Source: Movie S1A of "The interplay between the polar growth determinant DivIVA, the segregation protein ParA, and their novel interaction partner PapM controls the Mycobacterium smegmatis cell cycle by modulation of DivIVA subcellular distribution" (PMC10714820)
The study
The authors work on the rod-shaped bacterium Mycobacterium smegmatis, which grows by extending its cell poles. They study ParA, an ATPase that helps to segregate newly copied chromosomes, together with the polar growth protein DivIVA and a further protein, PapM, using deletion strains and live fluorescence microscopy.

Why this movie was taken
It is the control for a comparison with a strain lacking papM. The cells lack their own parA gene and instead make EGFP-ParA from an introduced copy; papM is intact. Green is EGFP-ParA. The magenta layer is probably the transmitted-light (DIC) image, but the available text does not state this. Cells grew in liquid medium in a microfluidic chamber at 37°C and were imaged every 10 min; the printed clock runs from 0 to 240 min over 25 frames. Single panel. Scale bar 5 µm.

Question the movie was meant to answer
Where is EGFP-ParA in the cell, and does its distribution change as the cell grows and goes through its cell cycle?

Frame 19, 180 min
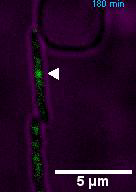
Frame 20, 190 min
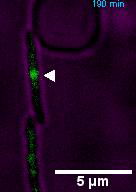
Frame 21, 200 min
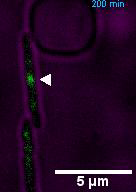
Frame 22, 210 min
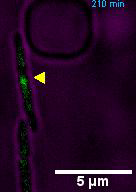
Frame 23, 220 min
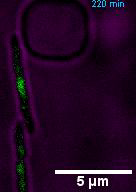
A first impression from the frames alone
The ParA focus keeps a fixed distance from the younger pole while the outer half lengthens, so the geometric middle moves to meet it. Seen (approximate readings from the contact sheets): from 170 to 230 min the focus stays about 3.1 to 3.2 µm from the junction end and about 1.5 µm past the edge of the chamber structure. Its distance to the outer tip grows from about 2.7 to 3.2 µm. Over the longer series the junction end also stays about 4.7 µm from the structure, while the outer tip advances. Established: mycobacteria grow from the poles, and the old pole usually grows faster. Inference: most elongation here occurs at the outer, older pole, and ParA is held at a place fixed in the cell body rather than centred by repeated measurement of cell length. This would suit a wall or septal landmark, or an anchored nucleoid region. ParA is not concentrated at the tip that appears to grow.

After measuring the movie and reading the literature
Midcell ParA spot stays put; old end grows
In one mycobacterial cell, a spot of the chromosome-sorting protein ParA stayed about 3.1 micrometres from the younger end for an hour while the half on the older side lengthened, which is what known faster growth at the older end would give; what holds the spot was not tested.

Mycobacteria lengthen at their poles, and an older pole usually outgrows one newly made by division. The first reader saw a midcell ParA focus that seemed to keep its distance from the younger pole while the older half lengthened.

Three tests the stronger reading needs cannot be run on these data: a wall label, a DNA or septum label, and many cells of known pole age. The substitute, an envelope mark in the same cell, was inconclusive, and a late kink lies about 1 µm from the focus.

The observation itself holds in one cell over seven frames. The focus stays 3.02-3.22 µm from the younger end (0.06 ± 0.08 µm/h) while its distance to the outer tip rises from 2.59 to 3.31 µm (0.84 ± 0.11 µm/h). Its position goes from 0.544 to 0.493 of cell length. After registration the junction stays 4.56-4.86 µm from the chamber structure. Video compression clips the ends in some frames, about half of the outer gain is one step at 210 min, and length looks nearly flat from 130 to 170 min while the tip lies against the wall. The rate is therefore rough and the claimed longer advance is not secure.

The growth reading is ordinary. Division was marked at 30 min, so the inner pole is 140-200 min old, within the published 2.9 ± 0.8 h lag of new poles (PMC6978421). The lower sister's division notch, a mark that is not ParA, also stays about 2.4-2.6 µm from its younger end. Joyce et al. described a septal spot placed at midcell followed by unequal pole growth (PMC3438161).

The positional reading is weaker. The focus is the only body marker in this cell, so fixed ParA and old-pole growth come from the same numbers. A focus that forms slightly off centre and settles at the middle would look nearly the same. The lower sister has no steady focus before dividing, so the pattern is in 1 of 2 sisters. The papM-deletion movie could not be used.

The source paper reports the focus at the division site and plots its normalised position for 30 cells. In its three clearest kymographs, read by eye, both sides of the band lengthen, so 0 of 3 keep a fixed distance.

Verdict: a real, modest observation in one cell. It is a new case of known asymmetric polar growth past a midcell protein; what positions ParA is untested.

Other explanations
1. Slow centring: the focus forms slightly beyond the middle (0.544) and relaxes to about 0.49. Fits nearly as well, since the whole shift is 0.05 of cell length and it ends at the middle. Against: 0.484 and 0.478 in frames 22-23 overshoot slightly, within error. About 20%.
2. Artefact: the tip emerging from the wall halo plus codec blocks make most of the outer lengthening. For: step at 210 min, flat length in frames 14-18. Against: frames 18-21 already trend. About 10%.
3. Symmetric growth with a constant fraction: disfavoured (0.84 versus 0.06 µm/h). About 3%.
4. New pole blocked by its sister: the sisters slide past one another, and published ablation and displacement tests show contact does not cause the lag. About 2%.
Within the best explanation, septum, wall and nucleoid anchors are not separable here.

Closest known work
Nearest: PMC3438161 (Joyce 2012, opened). PBP1a septal spot placed at midcell (87% in the central 20%; n = 23), then poles grow at different rates (mean ratio 2.39). Same geometry; marker is PBP1a, not ParA.
PMC6978421 (Hannebelle 2020, opened): new-pole lag measured from immobile surface marks. Matching rates; no ParA.
PMC6007833 (opened): ParA gathers at midcell, the future new pole, before division. Same focus; no two-pole distance analysis in the passages read.
PMC10714820 (source, opened): same focus, position normalised.
Left as new: only the two separate pole distances for a ParA focus, in one cell.

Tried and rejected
- Drift: chamber structure registered; distances hold.
- End threshold: levels 20 and 25 agree within about 0.15 µm in frames 18-23; level 15 failed in frames 20-22, where a codec block moved the junction.
- Frames 8-17: the brightest peak hops between both halves (0.13 to 0.94 of length) and the wall hides the tip.
- Width and bend as an independent mark in the upper cell: inconclusive, green speckle leaks into the transmitted-light layer; the late kink is offset from the focus.
- First division: peak at y 93 in frames 2 and 4 and 94 in frame 3, too short for a trend.
- S1B: overlapping cells.

